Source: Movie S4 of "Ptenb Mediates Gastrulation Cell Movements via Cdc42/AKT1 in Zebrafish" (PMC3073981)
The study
The authors inject zebrafish embryos at the one-cell stage with antisense morpholinos that block translation of ptenb, a zebrafish isoform of the lipid phosphatase PTEN, which counteracts PI3 kinase. They then examine cell movements, protrusions and actin during gastrulation.

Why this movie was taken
It is the knockdown half of a pair on the leading edge of the prechordal plate; the partner movie shows an embryo given a standard control morpholino. This embryo received 10 ng of ptenb morpholino tMO1 and was filmed alive at 90% epiboly, dechorionated and mounted in low-melting agarose. Imaging is label-free DIC with a 63x water-immersion objective, so there are no fluorescent markers and grey levels do not report any molecule. Single panel, anterior toward the top. Frames are 5 s apart for about 5 min (60 frames). No clock or scale bar is visible in the first and last frames.

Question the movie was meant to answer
How do prechordal plate leading-edge cells behave in a ptenb-knockdown embryo, in the protrusions they form and in how they migrate, for comparison with the control?

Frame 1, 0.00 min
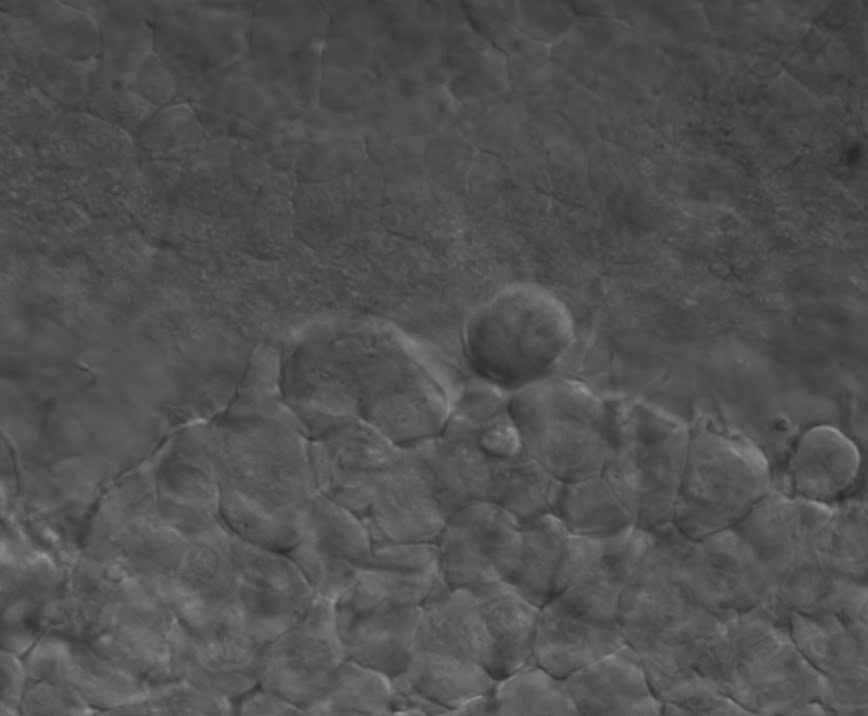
The prechordal plate is a cohesive group of mesendoderm cells that internalised at the dorsal margin and now leads the axial mesoderm toward the animal pole, crawling between the overlying ectoderm and the yolk cell. In zebrafish work, its front cells extend actin-driven lamellipodia and filopodia as well as pressure-driven blebs, while cadherin contacts keep the group together and help orient it. PI3 kinase makes PIP3, which promotes actin assembly at the membrane through Rac; PTEN removes PIP3. Lowering Ptenb therefore tests whether this brake is needed to control protrusions and directed advance.

Here the plate cells are tightly packed, with polygonal contacts behind an irregular front facing anterior. The faint cell outlines ahead probably belong to ectoderm in another focal plane. Several front cells already have protrusions: one on the left sends up a tapered process, and fine, filopodium-like spikes project from the margin to the right of the centre. One large spherical cell sits ahead of its neighbours and a smaller sphere lies at the far right; they could be loosely attached, rounding for division, or, for the smaller one, a large bleb. A single frame cannot show whether any protrusion is growing or the front is advancing, and only the control can tie these features to Ptenb loss.

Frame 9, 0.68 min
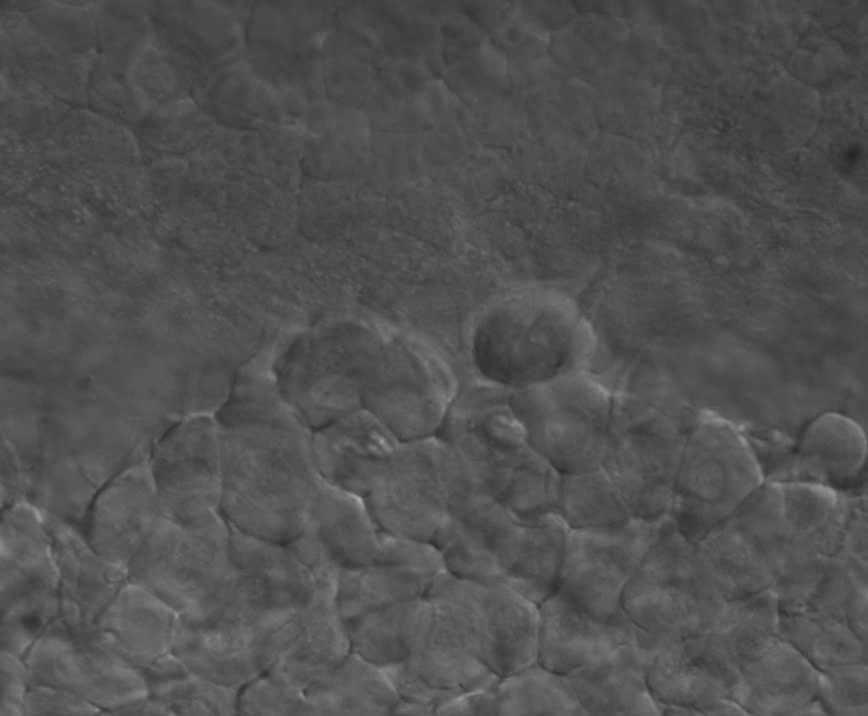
The front cells are remodelling their protrusions within seconds while the plate keeps its contacts and creeps anteriorly. Between the two spheres, one filopodium-like spike stands out at a cell junction by 0.08 min and persists past 0.5 min while its shorter neighbours fade. By 0.6 min a thin, clear outline arches from the same stretch of margin, beginning beside that spike. It could be a thin lamellipodium held up by the spikes, or a bleb where membrane lifts from the cortex. Beside the small sphere, a small dark knot and a ragged fringe draw out by about 0.3 min into streaked strands that bridge the front cell and the sphere, probably folded membrane or thin processes touching it. The large sphere has a paler rim on one side, though a small focus shift could contribute.

The tapered process on the left persists but narrows and bends along its neighbour, so not every protrusion turns over as fast. The smaller sphere also persists, which slightly favours a rounded cell over a transient bleb. The plate has moved forward by well under a tenth of a cell width, and the overlying layer, probably ectoderm, by about the same, so crawling cannot yet be separated from shared movement.

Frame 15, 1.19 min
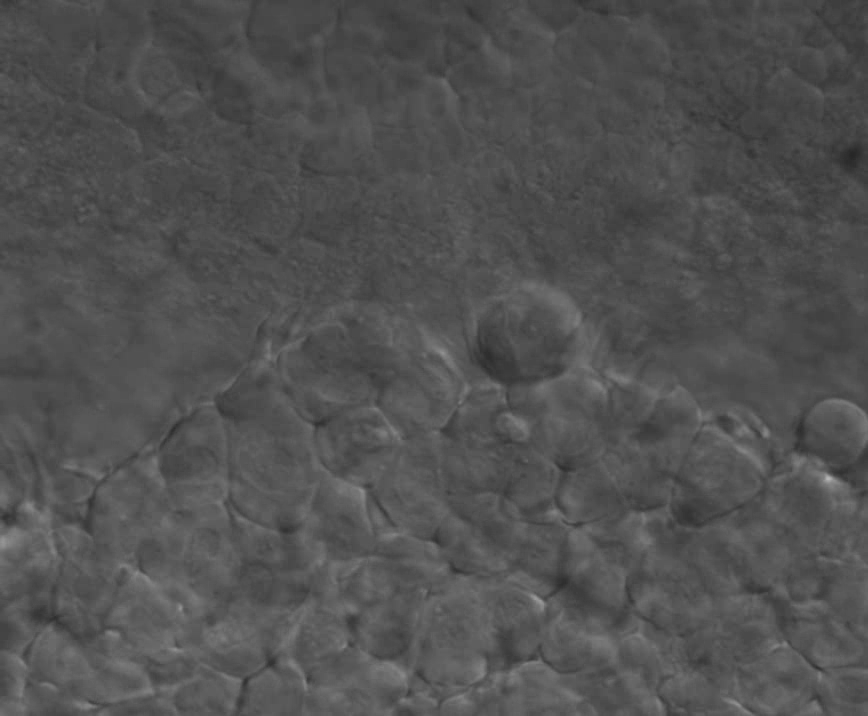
The front cells pull some protrusions back and raise others while the plate stays cohesive. On the left, the broad tapered process collapses between about 0.7 and 0.9 min: its translucent body draws back to the cell's shoulder, and two thin spikes are left standing, one of them long and slanted along the neighbouring paired cells. Spikes that stay behind as a sheet withdraws are more likely bundles or retraction fibres left from that process than new growth from its tip, although focus also shifts. They shorten by 1.19 min.

Between the spheres, the thin arch becomes pointed by about 0.85 min and is largely gone by 0.93 min; a lower, rounded cell edge is clear there by 1.19 min. The pointed stage makes a simple bleb less likely and fits a thin lamellipodium folding back.

From about 1.0 min, the ragged fringe on the cell nearer the small sphere lifts into a folded arch. This is probably a ruffling lamellipodium, formed as Rac-driven actin assembly raises membrane that has not gripped a substrate; clustered blebs are an alternative. The strands to the small sphere disappear meanwhile, and the sphere persists, further favouring a rounded cell. The plate is now about an eighth of a cell width farther anterior than at the start, slightly more than the overlying layer.

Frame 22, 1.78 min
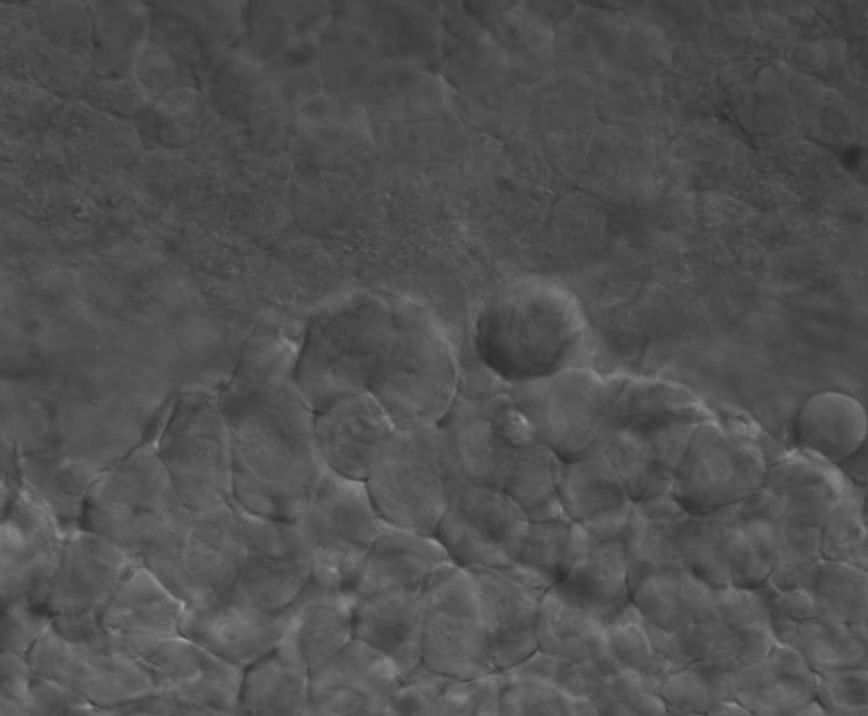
The front cells shift their protrusive activity along the margin while the plate keeps advancing as a unit. Between the large sphere and the previously ruffling cell, thin streaked processes reach well forward at about 1.4–1.6 min and then withdraw. Below them the cell edge carries a folded fringe by 1.53 min, which broadens into a striated band with fine spikes by 1.78 min, while the older arched fringe beside the small sphere flattens. This fits neighbouring cells making actin-rich ruffles in turn, probably as local Rac-driven assembly rises and falls; whether excess PIP3 contributes cannot be seen here.

On the left, the cell that had withdrawn its process extends it again: the pointed, spiky shoulder fills out from about 1.5 min into a broad, tapered sheet with a bright tip by 1.78 min. The same cell therefore cycles through extension, collapse and re-extension within about a minute. Fine processes line the edge of the cell behind it.

The paired front cells appear rounder and their contacts sharper, but the focal plane has shifted, so this is not good evidence of rounding. Both spheres persist without dividing or visibly spreading. The plate is about a fifth of a cell width ahead of its starting position; the overlying layer has moved about three quarters as far.

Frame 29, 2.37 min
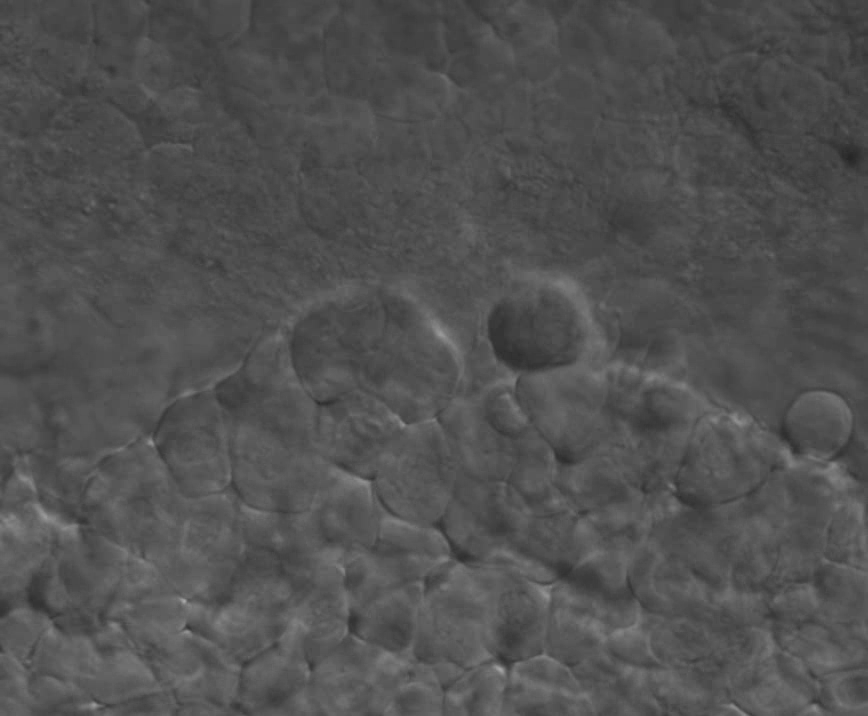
The front cells keep their protrusions in different states: those left of the paired cells go quiet while those between the two spheres stay active. On the left, the re-extended tapered sheet shrinks from about 2.0 min, and with the fine processes behind it gives way to a nearly smooth, taut edge by 2.37 min. This fits retraction of actin-based protrusions with cortical tension smoothing the margin, although a focus shift, clearest after 2.03 min, could hide thin processes. Between the spheres, the striated, spiky band persists for over half a minute, and a faint veil extends ahead of it at the end, probably a thin lamellipodium.

Just behind the large sphere, a small granular spot resolves into a smooth, rounded profile by 2.20 min. It could be a bleb pushed between cells, but refocusing on an existing structure is equally plausible.

The small sphere continues anteriorly and drifts slightly toward the midline of the plate without changing shape. The plate has now advanced about a quarter of a cell width since the start, and the left-hand cells advance at least as far as the rest although their margin is quiet, so forward movement does not depend on large visible protrusions at every stretch of the edge.

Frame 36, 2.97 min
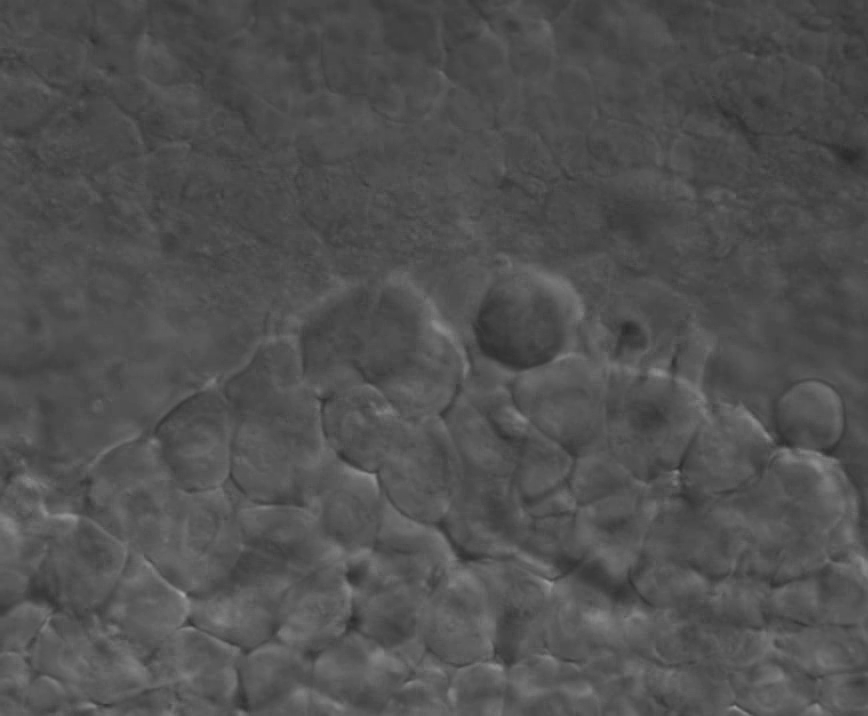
The active front cell between the two spheres now pushes its protrusions farther forward. Its striated band gives way to a clearer rounded edge, with upright spikes and a thin veil ahead by 2.97 min, which fits a lamellipodium stiffened by filopodial actin bundles. A dark, streaked spot appears ahead of this edge at 2.46 min, becomes compact by 2.71 min and moves farther from the cell by 2.97 min. It may be a ruffle folding back on itself or a protrusion seen end-on.

Behind the large sphere, the smooth rounded profile shrinks to a small, wrinkled remnant between about 2.46 and 2.71 min. That brief life favours a bleb, probably pulled back as actomyosin reassembled beneath its membrane, though focus also shifts here.

On the quiet left flank, short spikes return at two cell junctions, so the earlier smoothing was temporary or partly a focus effect. The plate stays cohesive and lies a little over a quarter of a cell width ahead of where it began, while the overlying layer has moved about three quarters as far. The small sphere, which has been moving faster than the plate, reaches its most anterior position at about this time.

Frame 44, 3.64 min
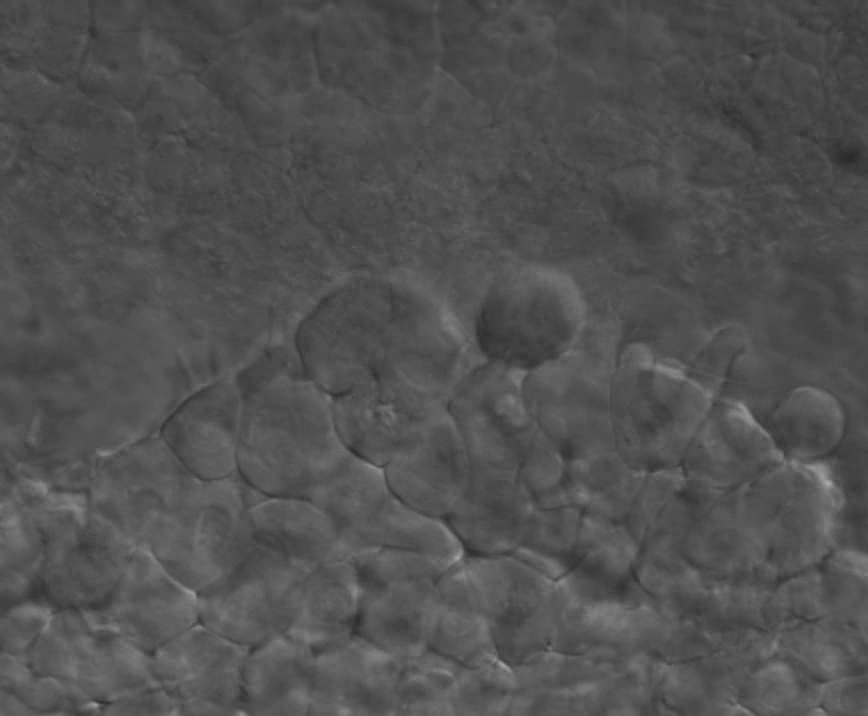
The active front cell between the two spheres trades a broad, thin veil for narrower protrusions. The veil arches widely ahead of the cell at about 3.05–3.2 min, then fades by 3.56 min, leaving a blunt, finger-like process angled toward the small sphere. This fits a lamellipodium that failed to hold a grip and collapsed, with part of it perhaps folding into the finger. The compact dark spot remains beneath the arch until 3.22 min, then disappears at 3.31 min as a bright, rounded knob becomes clear at the same front corner of the cell. Spot and knob may be one fold or small protrusion drawn back to the margin and seen in a different focal plane; a small bleb is an alternative for the knob.

Behind the small sphere, the neighbouring cell's smooth edge becomes fringed by 3.56 min, probably renewed ruffling. Upright, filopodium-like spikes also become clear on the left flank.

The wrinkled remnant behind the large sphere persists and looks rounder, weakening the reading of a retracting bleb. The cohesive plate has moved about a third of a cell width since the start, but the small sphere now slips slightly back relative to its neighbours. It is probably carried or nudged rather than pulling the plate.

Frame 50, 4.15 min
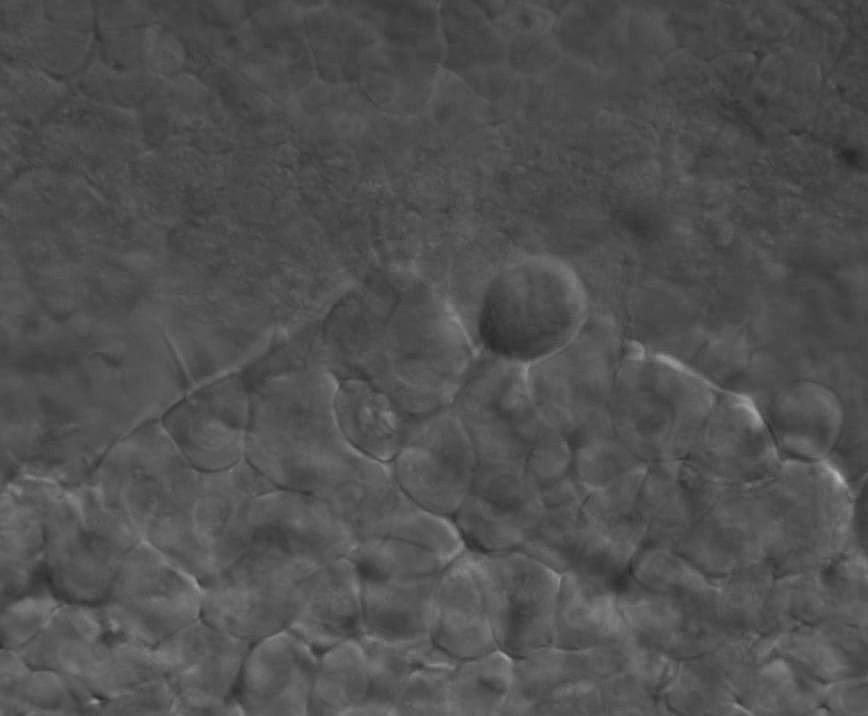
The active front cell between the spheres is taking down its larger protrusions and smoothing its margin, while thin spikes still form nearby. Its finger-like process sharpens to a pointed tip at 3.73 min, then becomes ragged and is only a faint, roughly triangular trace by 4.15 min. The angular tip makes actin-supported membrane more likely than a bleb. The corner knob also shrinks, and this cell and its neighbour come to share a taut, nearly continuous edge. Actin disassembly with cortical contraction probably drives this, though focus drift contributes to the fading.

From about 3.9 min, a long, fine filopodium-like process rises beside the large sphere, then grows fainter. On the left flank, the short spikes give way to one longer, slanted spike, so actin-bundle growth continues locally.

The wrinkled remnant behind the large sphere fades again, leaving bleb retraction and refocusing unresolved. The paired front cells lose their rounded outline and show a ruffled tip, but again with refocusing. Contacts hold, and the plate keeps its pace while the large protrusions are withdrawn: it now lies nearly two fifths of a cell width ahead of its start.

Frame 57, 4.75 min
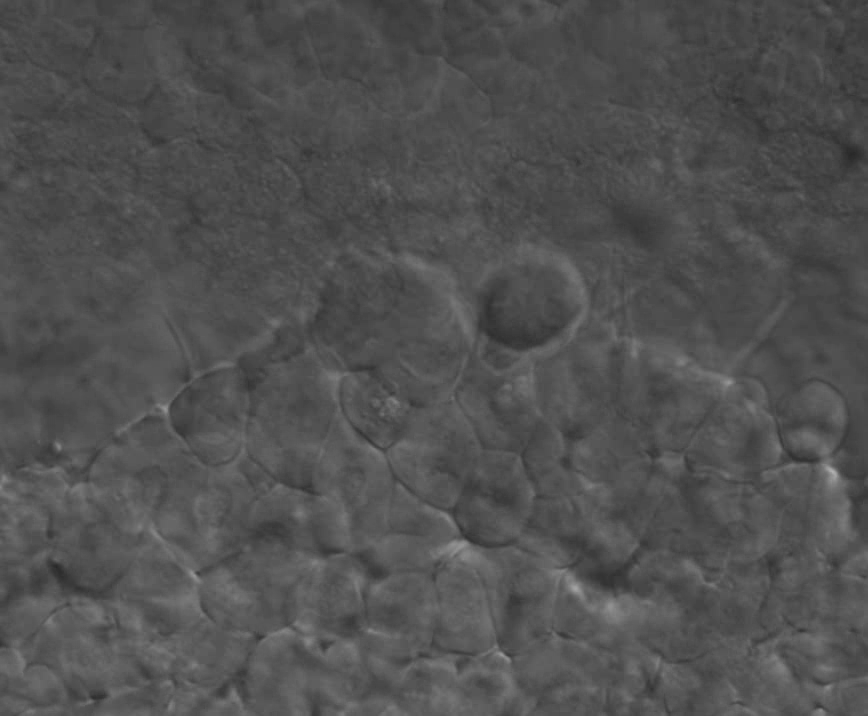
The front cells now favour long, thin protrusions over broad sheets. From about 4.3 min, a spike slants forward near the small sphere, rising from the faint triangular remains of the collapsed finger, and by about 4.6 min it reaches most of a cell's width. Growth on this timescale fits a filopodium built by actin polymerising at its tip, perhaps re-using bundles left in the finger; refocusing may reveal part of its length. Beside the large sphere, a straight upright process sharpens at 4.41 min and is joined by finer ones, while the slanted spike on the left flank persists. The taut edge between the spheres becomes fainter and more broken, so that quiet, smooth state was brief or partly a matter of focus.

The paired front cells regain a large, rounded outline, but the focus shifts at the same time, so bulging is unproven. A thin-walled profile beneath the large sphere could be a bleb or newly focused membrane. A small, smooth dome also appears at the end on the cell beside the small sphere, at the foot of the long spike. The plate remains cohesive and is now close to half a cell width ahead of its start, while the overlying layer has moved about seven tenths as far.

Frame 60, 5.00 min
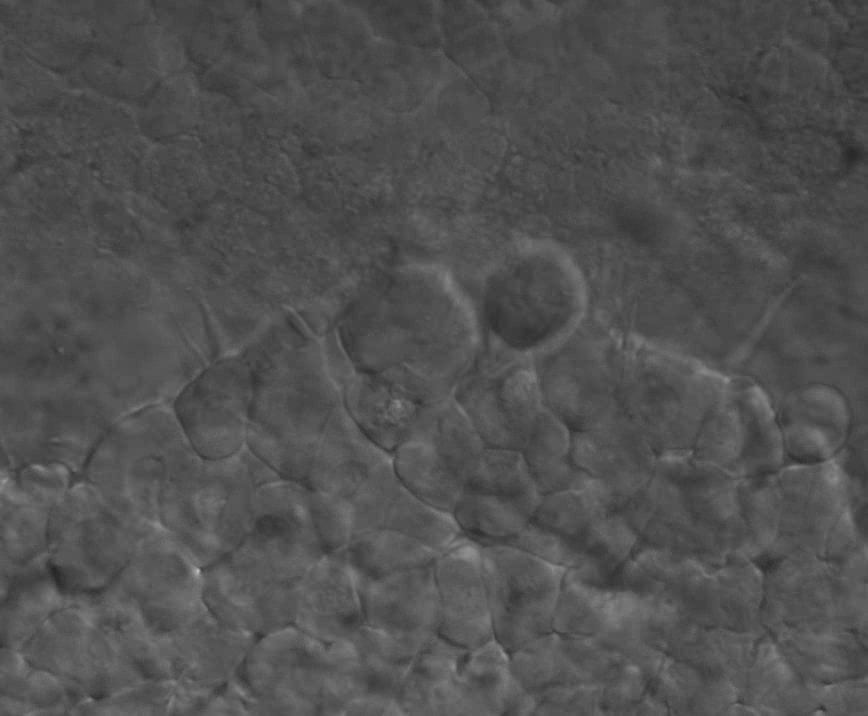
The front cells end the movie still extending the margin while their contacts hold the plate together. The long, filopodium-like spike near the small sphere persists, about 40 s after it first rose. At its foot, the smooth dome on the cell beside the small sphere widens until 4.92 min and becomes a bright, folded edge by 5.00 min. Its smooth outline and fast expansion make it a good bleb candidate, pushed out by pressure and then covered by new cortex, though a change of focus could produce the last step. On the left flank, the slanted spike is joined by a second, tapered one at 5.00 min, and a short forked process appears at the junction beside the paired front cells. The last step shows about twice the usual change, probably because a frame was lost, so these may be existing processes coming into view rather than new actin growth.

The large rounded outline of the paired front cells narrows on its left side by 4.92 min, and the thin-walled profile beneath the large sphere fades. Retraction or refocusing could explain either change.

Over five minutes the plate has advanced about half a cell width without breaking up, and the overlying layer about seven tenths of that distance. The cells therefore do move forward while their protrusions turn over, but only part of the movement is relative to the tissue above them. Whether this is slower than normal cannot be read from this embryo alone.

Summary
The prechordal plate moves as a cohesive group, its front cells extending protrusions while contacts couple them to the cells behind. Here protrusions lasted from tens of seconds to about a minute. On the left, one cell's tapered process collapsed at 0.7–0.9 min leaving thin spikes, refilled as a broad sheet by 1.8 min and shrank again by 2.4 min. A folded fringe, probably a ruffling lamellipodium, arched over the cell beside the small sphere at about 1.0–1.4 min. Activity then moved to the cell between the spheres, whose veil and spikes (2.4–3.3 min) collapsed into a pointed finger and a smoother edge by 4.15 min. A long filopodium-like spike rose from the finger's remains and reached about a cell's width from about 4.6 min to the end.

Throughout, the plate advanced steadily, about half a cell width in five minutes. The overlying layer, probably ectoderm, moved the same way about seven tenths as far. In late gastrulation, modelling of tissue flow suggests anterior-directed forces on the neuroectoderm (PMC12227548), so shared tissue movement is expected, but embryo drift would look similar.

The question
Partly. In this knockdown embryo, front cells form ruffles, thin sheets, fingers and spikes (1.19, 2.97, 3.64 and 5.00 min), changing type and place while some edges stay smooth. The best bleb candidate is a smooth dome beside the small sphere at 4.75–4.92 min. The cells move together and none visibly leaves. If cells are 15–20 µm wide, displacement is roughly 1.5–2 µm/min, uncalibrated and not drift-corrected; the front averaged 2.3 µm/min in control embryos of another study, in early gastrulation (PMC4339552).

The partner control embryo, filmed the same way, advanced about 1.8 times as far in the same frame, and about twice as far relative to its overlying layer. That agrees with slower migration after Ptenb loss. However, the control's overlying layer also moved faster, and this is one embryo against one, so mounting, stage or axis position could contribute. Protrusions differ less simply. The control front also makes a long persistent spike, ruffles and thin sheets, and shows several rounded, bleb-like domes on an otherwise compact margin. Broad veils and fingers seem more prominent in the knockdown, which would fit excess PIP3 feeding Rac-driven actin assembly, but this was not counted and PIP3 is not reported here. Protrusion counts and drift-corrected tracks in more embryos are needed.

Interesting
1. The two spherical cells behave differently. The large one travels anteriorly with the plate for the whole movie. The small one moves faster than the plate until about 3 min, then stops and slips back slightly while its neighbours catch up. Neither obviously spreads or divides. They may be rounded for mitosis or poorly adherent cells carried by neighbours. In the control, cells ahead of the front also occur, but several are elongated with processes, so loose cells are not peculiar to the knockdown. Histone and membrane labels, longer filming and a cadherin reporter would test why they are round.

2. The paired front cells and left flank shift toward the large sphere as they go forward, and the left-hand cells advance most, so the front becomes more peaked by 4.15–5.00 min. This could be convergence of the leading cells, or rotation and refocusing. A larger sideways shift on the left also occurs in the control, so it need not reflect Ptenb loss. Confidence is moderate for the shift, low for its cause. Three-dimensional nuclear tracking relative to ectoderm and yolk would separate these.

3. The cell just behind the paired cells contains a cluster of granules, visible by about 0.7–0.9 min and clear at 4.15 and 5.00 min. A front cell in the control carries a similar cluster throughout, which argues against a knockdown-specific effect. It could be yolk, endocytic vesicles, perhaps macropinosomes, or early cell death. Dextran uptake, a lysosome dye and a caspase reporter would distinguish them.

